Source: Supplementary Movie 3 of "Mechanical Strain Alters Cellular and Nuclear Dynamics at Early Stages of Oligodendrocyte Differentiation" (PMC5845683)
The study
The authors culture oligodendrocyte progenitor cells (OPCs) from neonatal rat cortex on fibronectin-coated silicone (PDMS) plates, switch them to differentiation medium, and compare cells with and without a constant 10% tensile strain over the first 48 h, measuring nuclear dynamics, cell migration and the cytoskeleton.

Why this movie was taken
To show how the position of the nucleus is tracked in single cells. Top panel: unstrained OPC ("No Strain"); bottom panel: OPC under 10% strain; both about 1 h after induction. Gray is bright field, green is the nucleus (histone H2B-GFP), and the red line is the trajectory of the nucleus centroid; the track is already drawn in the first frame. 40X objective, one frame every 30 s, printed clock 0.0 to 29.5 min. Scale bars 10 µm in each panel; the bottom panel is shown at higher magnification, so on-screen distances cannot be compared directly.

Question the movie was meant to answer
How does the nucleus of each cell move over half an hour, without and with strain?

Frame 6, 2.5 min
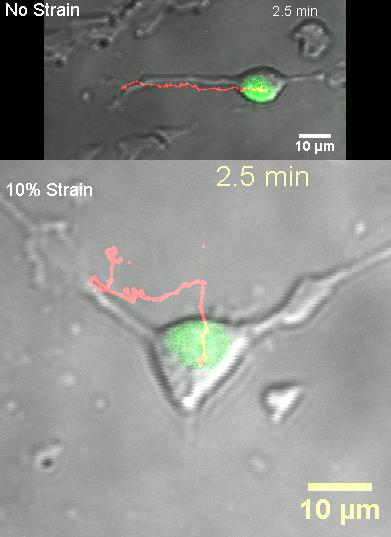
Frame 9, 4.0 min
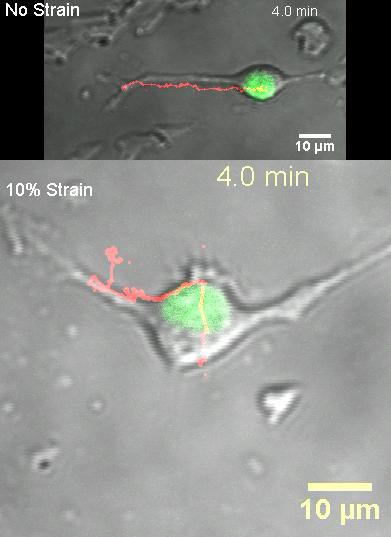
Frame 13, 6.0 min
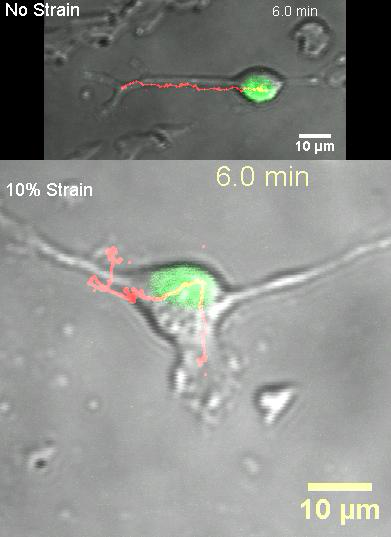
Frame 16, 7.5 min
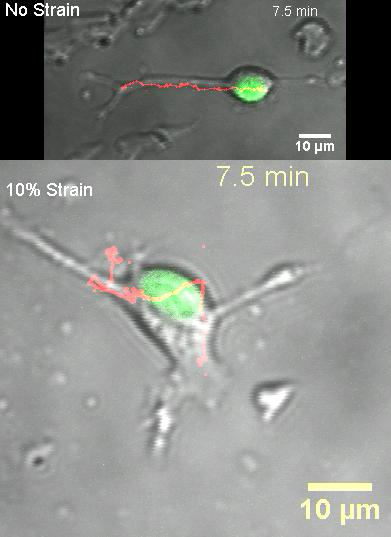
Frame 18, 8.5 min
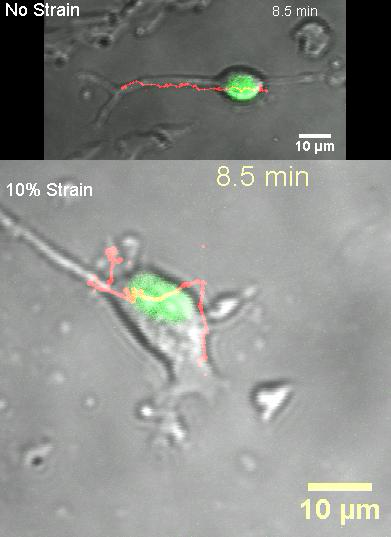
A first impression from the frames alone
The nucleus may be carried like a bead on taut strings, with its direction set by which anchors remain. Seen: after the first process retracts (by 2.5 min), nucleus and soma move into the angle between the two remaining processes until these lie nearly in line (about 6 min). After the second process fails (7.5 min), the nucleus moves toward the survivor. With holds on several sides it stalls (about 12-16 min). It jumps about 5 µm sideways at 23.0 min, when the rebuilt process loses its distal arm and the cross-strand disappears. Most fresh protrusions do not draw it. Inference: nuclear direction may follow the changing vector sum of process tensions rather than a fixed front. The extra anchors, more than strain itself, could then explain the low persistence. The lag of a minute or more between the first retraction and the main jump, and ruffling ahead of that jump, show that passive recoil alone is not enough.

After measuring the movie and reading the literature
A glial nucleus sometimes jumps after process loss
In one stretched glial progenitor cell, the nucleus moved roughly away from a process in all three visible losses of a process or arm, but half of its twelve largest steps had no visible loss, so a balance of process pulls is untested as the cause and explains the path only partly.

The tests that would decide this cannot be run from the movie: cutting a process, measuring traction, or comparing strained and unstrained cells with equal process number. The simple form of the claim also meets a count against it. Of the twelve largest steps of the strained cell's nucleus, six have no visible loss of a process.

What is seen, after correcting stage drift, is one cell with three losses. While three processes are attached the nucleus barely moves. As the lower one collapses it steps 2.96 µm in the same 30 s, and goes 12.6 µm in 3 min, directly opposite the lost process. As the right-hand one retracts it moves 6.7 µm leftward over 3.5 min, but its first step is ordinary (1.37 µm, rank 15 of 59). When a distal arm and cross-strand vanish at 23.0 min it jumps 5.28 µm in one frame. The first 30 s of motion was 0, 46 and 38 degrees off the direction away from the lost process. Against random frames this alignment is unlikely by chance (p 0.001-0.009), though I chose events and bearings after seeing the track. The soma appears to move with the nucleus, so this is cell-body displacement and not movement of a nucleus within a cell.

Three details fail. There is no clean lag after the first loss. The second move is not simply toward the surviving process. And summing all process bearings predicts the next step only weakly (cosine 0.13-0.32).

The unstrained cell does not rescue the claim. Its leftward speed rises from 0.22 to 1.12 to 2.36 µm/min while its trailing process thins, but the rise begins before the process visibly separates. Weakening of the rear and active forward motion fit equally well. Video 4 gave one loose, confounded example and one process change without a jump. Since the two cells of this movie differ in both strain and process number, their difference in persistence cannot be assigned to either.

The source paper plots trajectory lengths (Fig. 3, S8) and shows these two cells as stills (Fig. S7); nothing I read or viewed relates direction to process loss. The nearest paper I opened, a review of neuronal migration, already describes process tension and reduced adhesion moving the soma in steps. What remains is a multipolar glial illustration.

Inference: attachment loss contributed to this cell's three moves (about 0.6), alongside protrusion and traction. A vector-sum rule is unlikely to be the main control (about 0.15). The mechanism is untested.

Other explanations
1. Protrusion-led migration with a switching front. For: ruffles from f7 precede the f8-11 surge; f36-38 follows the long upper-left process with nothing lost; 6 of 12 largest steps lack a loss. Against: f5-6 and f46-47 jumps coincide with loss. Contributes, 0.6.

2. Reverse or shared cause: soma motion or contraction pulls the process off. For: 30 s sampling cannot order events; leftward motion precedes the second failure (f12-13) and, in the unstrained cell, speeding up precedes visible separation. Against: at f2-5 the lower process shortens while the nucleus moves 1.4 µm net. About 0.3 for at least one event.

3. Nucleus moving inside a still soma. Against: soma and nucleus move together in the three losses by eye; soma centroid was not measured. For: nucleus is eccentric at f38-42. About 0.1 for the main jumps.

4. Drift or tracking artefact. Excluded for the jumps: the two background marks agree within 1-2 px over most of the movie. A missing frame at f46-47 is not excluded.

5. Strain causes low persistence: net/path 0.26 versus 0.80, one cell each, strain and process number confounded, jitter scaled differently. Cannot tell.

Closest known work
NEAREST OPENED: PMC7490296 (keyword passages), review of neuronal migration. Same: process tension, reduced adhesion and forces on the nucleus move the soma in steps. Differs: bipolar neurons; no multi-process geometry. What is left as new: one multipolar OPC in which 3 process losses precede or coincide with moves roughly away from them, an illustration and not a mechanism.

Other opened: PMC3648797 (keyword passages), same cell type, soma swells at front before fast displacement; no process-loss analysis. PMC3972233 (keyword passages), glioma nuclei on lines; nuclear and cell motion coupled in U87, microtubule/dynein force balance proposed in C6; differs in geometry and motor. PMC8807500 no vector-sum passage found; PMC8730821 keywords gave no match.

Abstract only: PMC11790904, process extension raises membrane tension and induces somal translocation; PMC6863396, membrane tension controls rear retraction.

From memory, not verified and not retrieved by searches 25, 31, 39: Bray 1979; Hanein et al. 2011 (neurite tension and soma migration); Lele group on trailing-edge detachment. If recalled correctly they hold the core idea.

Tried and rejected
- 'Vector sum predicts the next step': weak alignment only; bearings unblinded by hand, ring partly masked by labels.
- 'Lag of a minute or more': rejected.
- 'Every large step follows a loss': rejected, 6 of 12 do not.
- My own first draft said all three moves were within 30 deg of directly away: wrong; 46 and 38 deg in the first interval, 17 and 41 deg over 3 min.
- Unstrained cell as a clean replicate: rejected, speeding up starts before visible separation.
- Video4 as replicate: strained cell's soma moves about 9 px up (roughly 6 µm) as its lower-left process retracts, about 50 deg from directly away and toward a neighbouring cluster; unstrained cell moves 1-2 px during a thin-process change. Chosen by eye, integer-pixel tracking, left-panel drift unmeasured.
- First drift estimate saturated at 12 px and was replaced.

